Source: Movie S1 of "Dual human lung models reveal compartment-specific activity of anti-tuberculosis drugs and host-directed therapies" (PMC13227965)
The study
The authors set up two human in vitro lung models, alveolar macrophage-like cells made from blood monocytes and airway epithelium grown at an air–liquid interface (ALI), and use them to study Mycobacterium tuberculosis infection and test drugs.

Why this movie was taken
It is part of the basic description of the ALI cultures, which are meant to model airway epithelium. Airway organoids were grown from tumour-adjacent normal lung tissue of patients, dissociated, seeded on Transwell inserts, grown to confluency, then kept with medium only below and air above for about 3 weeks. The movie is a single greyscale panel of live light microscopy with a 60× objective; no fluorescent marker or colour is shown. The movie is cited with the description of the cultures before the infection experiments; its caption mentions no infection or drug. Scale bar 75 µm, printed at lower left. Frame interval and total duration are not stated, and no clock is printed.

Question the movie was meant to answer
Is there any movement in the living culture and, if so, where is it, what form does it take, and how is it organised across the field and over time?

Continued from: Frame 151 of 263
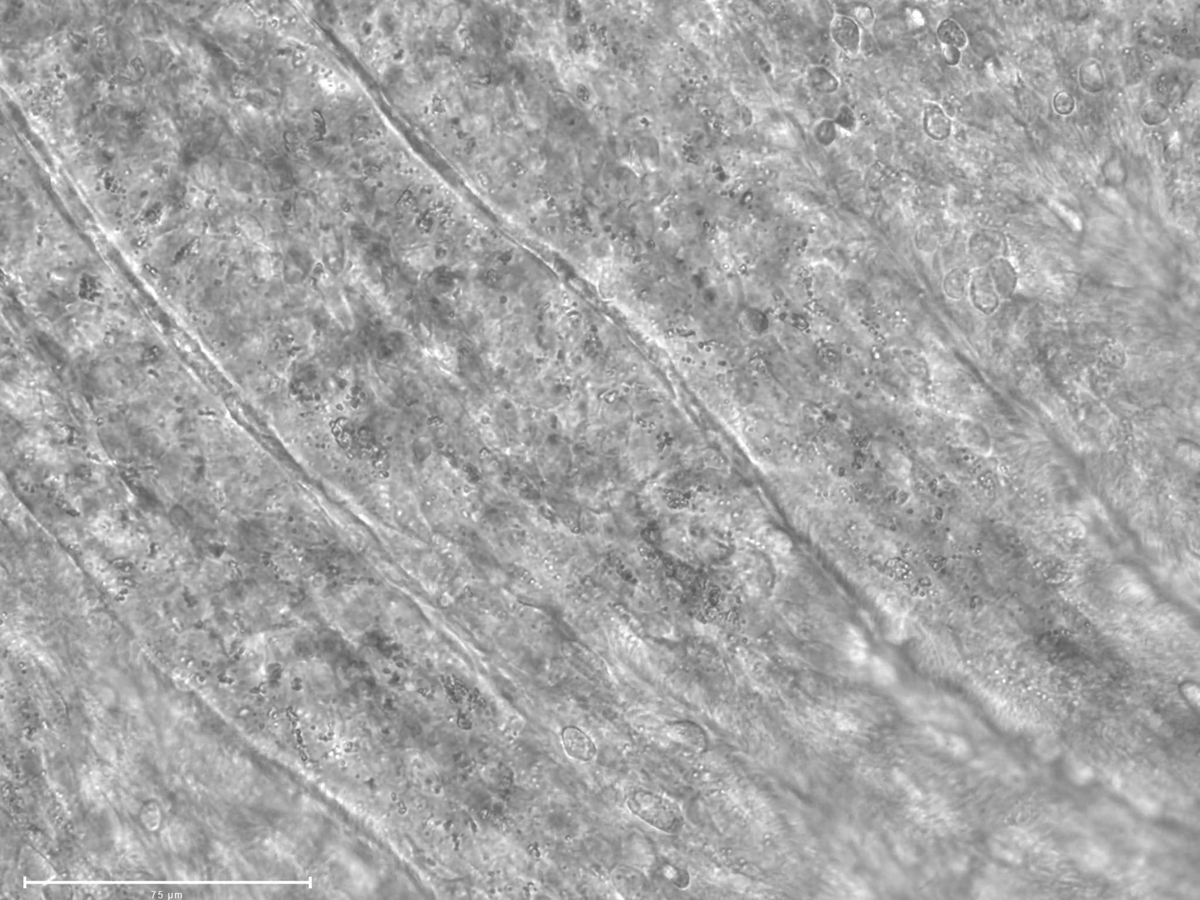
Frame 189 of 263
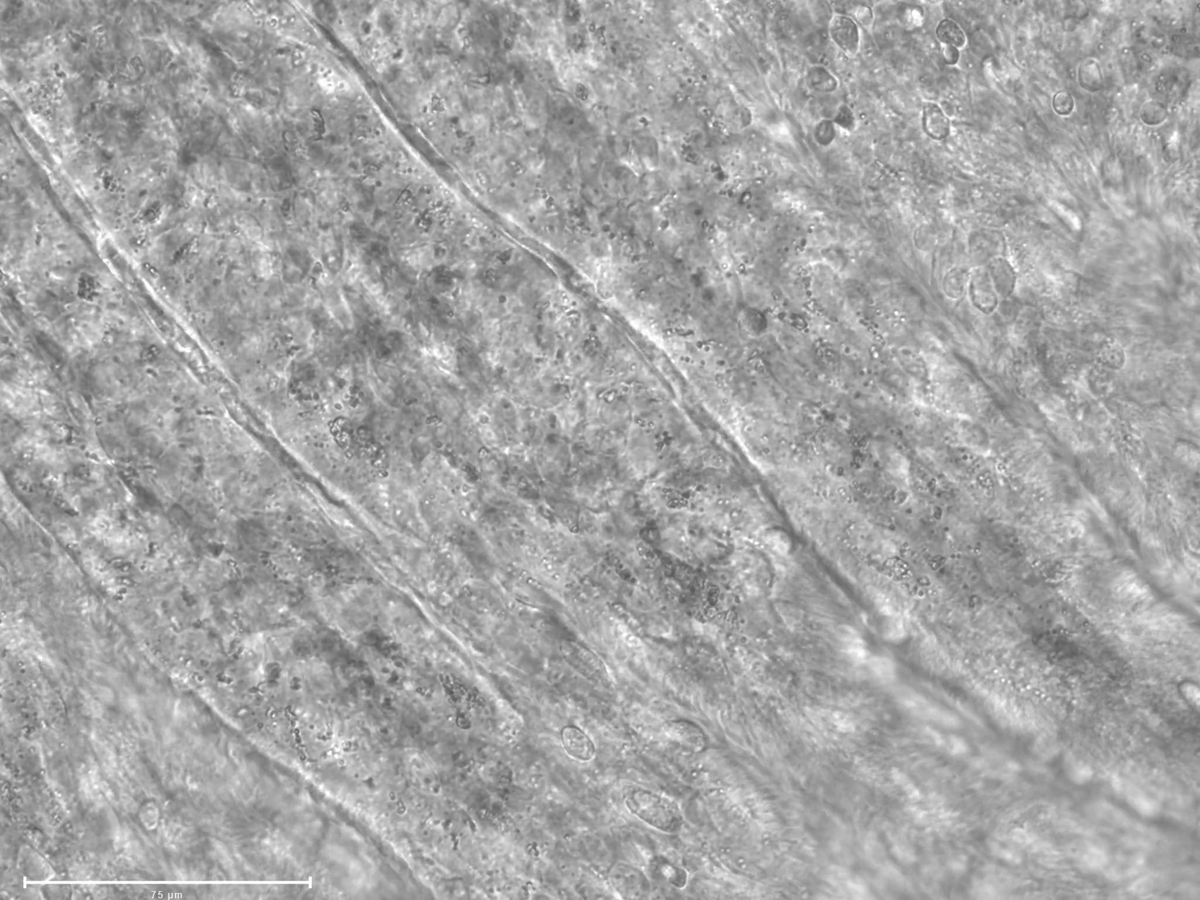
The epithelium keeps the same active sites as well as the same overall layout, which suggests that fixed patches of ciliated cells drive the motion. In the paired-edge line, the central stretch that looked fairly smooth at the previous time point has become beaded again. Beads regroup within roughly the same 20–30 µm, long enough to border several cells, while a bright narrowing just beyond it stays put. Mucus sliding along the line should carry its beads away, so their return favours rooted cilia, although a strand pinned at that narrowing and shaken from below still fits.

The beaded patch shifts slightly along the line and then reappears near where it began. That could be a short wave of offset strokes, but infrequent sampling of the beat could create the same impression. The neighbouring granules, oval cells and trio have not moved. Probably the cilia stir fluid or mucus locally; net clearance is still not shown.

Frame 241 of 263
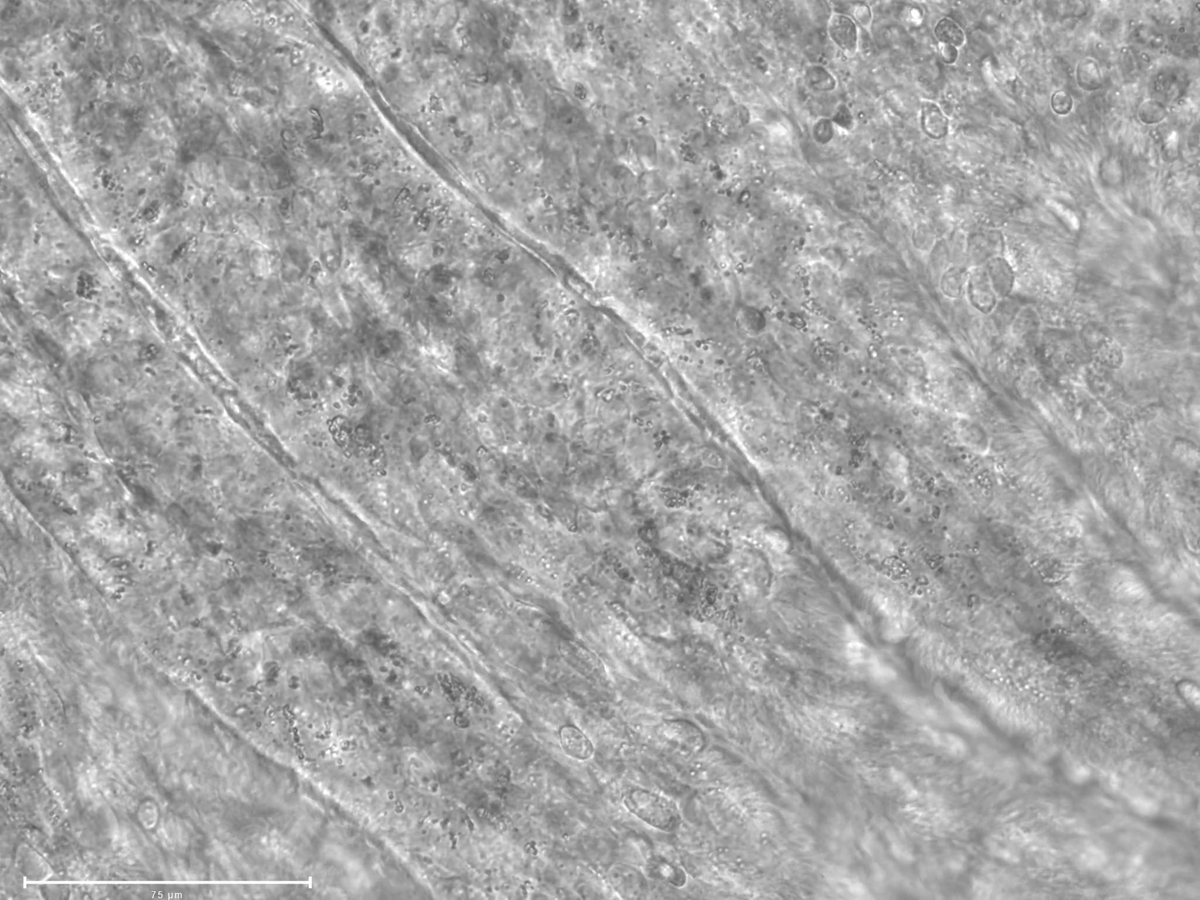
The epithelium beats at the same sites with no sign of spreading or weakening over some three to four further cycles. The furrows keep their paths, and the oval cells, trio and granule clusters keep their arrangement, so the pattern of activity probably follows where ciliated cells settled during differentiation.

Within the paired-edge line, beads now appear along roughly 40–50 µm, more than the 20–30 µm seen before, so more cells probably contribute. The bright narrowing keeps its position but brightens and dims as the margins beside it shift, which makes it look less like an inert anchor and slightly weakens the pinned-strand reading. In the stretch beside the beads on the side away from the fork, bands once more run away from the fork, cycle after cycle, whereas the beaded stretch itself shows no consistent direction. Cilia of neighbouring cells are probably in sequence over short distances and out of step over longer ones.

The beside-trio furrow keeps streaks on both flanks. Nothing is seen carried away, so clearance remains unshown.

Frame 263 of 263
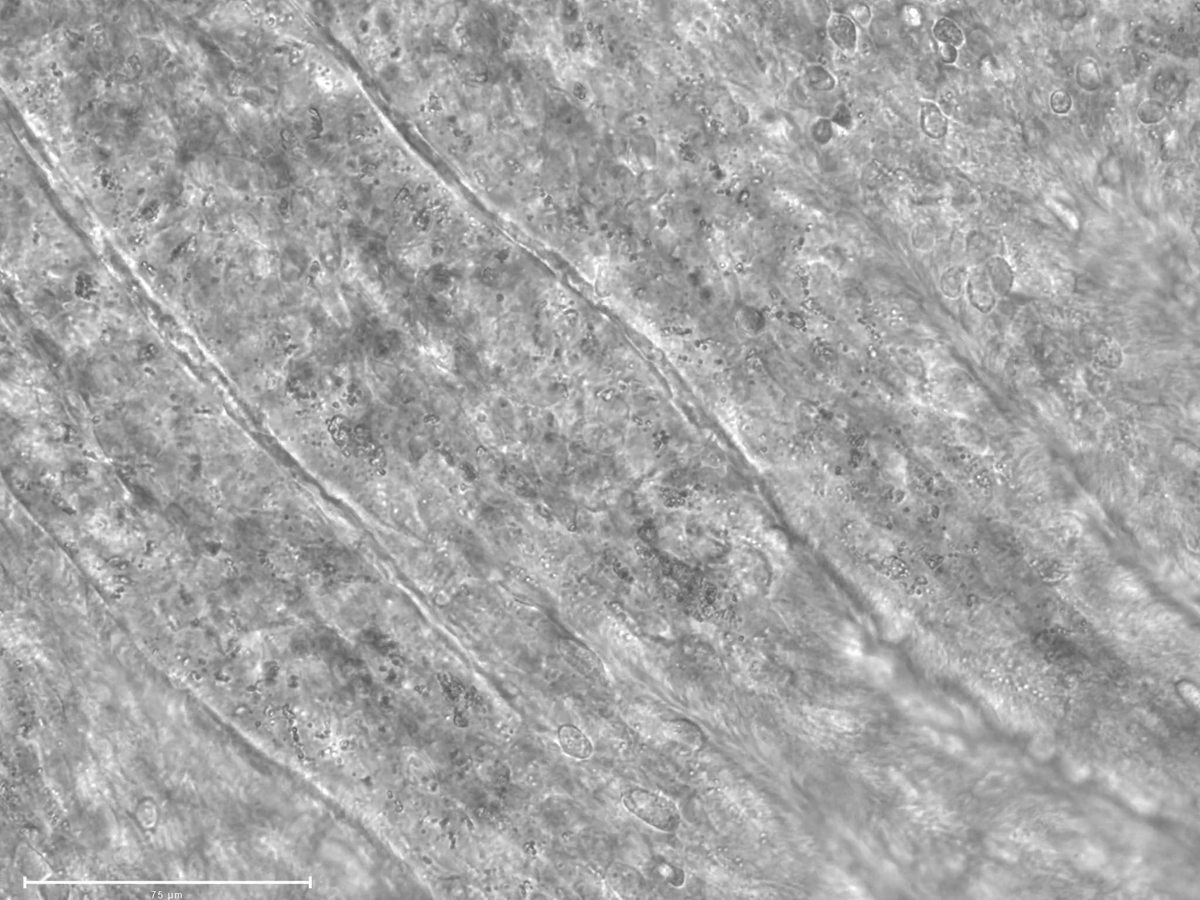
The epithelium ends as it began, with persistent, local beating on a fixed layout. In the paired-edge line, the margins draw together and the beads fade, then the gap reopens and the beads return along about 40 µm, without travelling on past the bright narrowing. Rooted cilia bending repeatedly from facing furrow walls remain the likeliest cause; an anchored mucus strand shaken from below is not excluded.

Rounded outlines beside the trio and next to one of the lower oval cells are clear at the start of this interval but veiled by fine streaks at the end, while their neighbours stay put. Their contrast has risen and fallen at about the pace of the beat, so this is one more passing veil and not a loss of cells. Cilia, or mucus they stir, therefore probably lie above fixed cells and extend beyond the furrow edges.

Overall, the motion is rhythmic, with a cycle of about 14–15 frames, patchy and stable in place. Neighbouring streaks share angles in places and bands run in sequence along short stretches, but no field-wide wave emerges. Beat frequency in hertz and net clearance remain unmeasurable here: the frame interval is unknown and no particle is carried away.

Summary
This airway epithelium behaves as a fixed sheet with motile cilia as its likeliest motors, although unlabelled light microscopy cannot identify them. In other airway cultures, dynein bends cilia in repeated strokes that push mucus. Here, about two-fifths of the field moves, with one shared rhythm: a cycle of about 14–15 frames (mostly 11–19), so the movie holds only about 18 cycles. In the fringe beside the trio, streaks pass through a sequence of postures and return to them from a fixed base. In the paired-edge line, beads form, fade and re-form at the same stretches, and bands beside them run repeatedly away from the fork.

The kymograph crosses the furrow nearest the lower-left edge and shows its margins cycling about every 12–15 frames throughout, while tissue alongside stays steady. The same rhythm holds in the other furrows and in the feathery zones; the paired-edge line and the next furrow toward the trio are a little slower, about 16–17 frames. Its strength does not change from the first third of the movie to the last.

One correction: cells and granules did not stay perfectly still. By frame 263 they have shifted together by about 2–3 µm with a slight rotation, and without measurable stretching, so this is sample or stage drift and not tissue contraction. Their arrangement is unchanged, and no cell or granule is seen carried away.

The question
The movie answers partly. Movement is clear. It lies along several furrows, in a broad feathery zone around and beyond the trio, and in a smaller one toward the opposite corner, while most granule-rich tissue between shows little in this focal plane. Rounded cells stand as still islands within the moving zones. Movement takes the form of leaning streaks, wavering margins and regrouping beads. Over time it is sustained and rhythmic across all 263 frames. Across the field it is patchy: the pace is similar everywhere, but the phase agrees only over a few micrometres. Some stretches carry short travelling patterns, and no field-wide wave appears. Beating cilia are likely, though mucus strands shaken by cilia remain possible. True frequency, stroke direction and net transport are not shown because timing is unknown. Undersampling cannot be excluded, but the narrow range of periods and the gradual change between frames make it less likely.

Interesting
1. Two neighbouring stretches of the furrow beside the trio carry patterns in opposite directions, both away from the part nearest the trio, throughout the movie. In the paired-edge line, bands run away from the fork in most intervals. These look like short metachronal waves, so the cells may be coordinated only locally, with polarity not yet aligned across the culture. I am confident that the two directions differ, less so which is which, since undersampling would reverse both. High-speed imaging at a known rate, with phase maps and basal-foot staining for polarity, would test this.

2. The active lines run nearly parallel, roughly 60–85 µm apart. The sheet may have buckled as it crowded, exposing cilia side-on along the folds. Confidence is moderate for folds and low for cause. Z-stacks with acetylated tubulin, ZO-1 and mucin staining would separate folds from mucus strands and show whether flatter still regions also carry cilia.

3. Rounded cells persist beside active cilia, and some outlines are veiled and unveiled at about the pace of the beat, so the moving layer probably passes over them. They may be shed cells trapped beneath mucus, implying weak clearance, or cells still within the epithelium. Confidence is low. Viability and E-cadherin staining, plus bead tracking before and after washing, would help distinguish these.

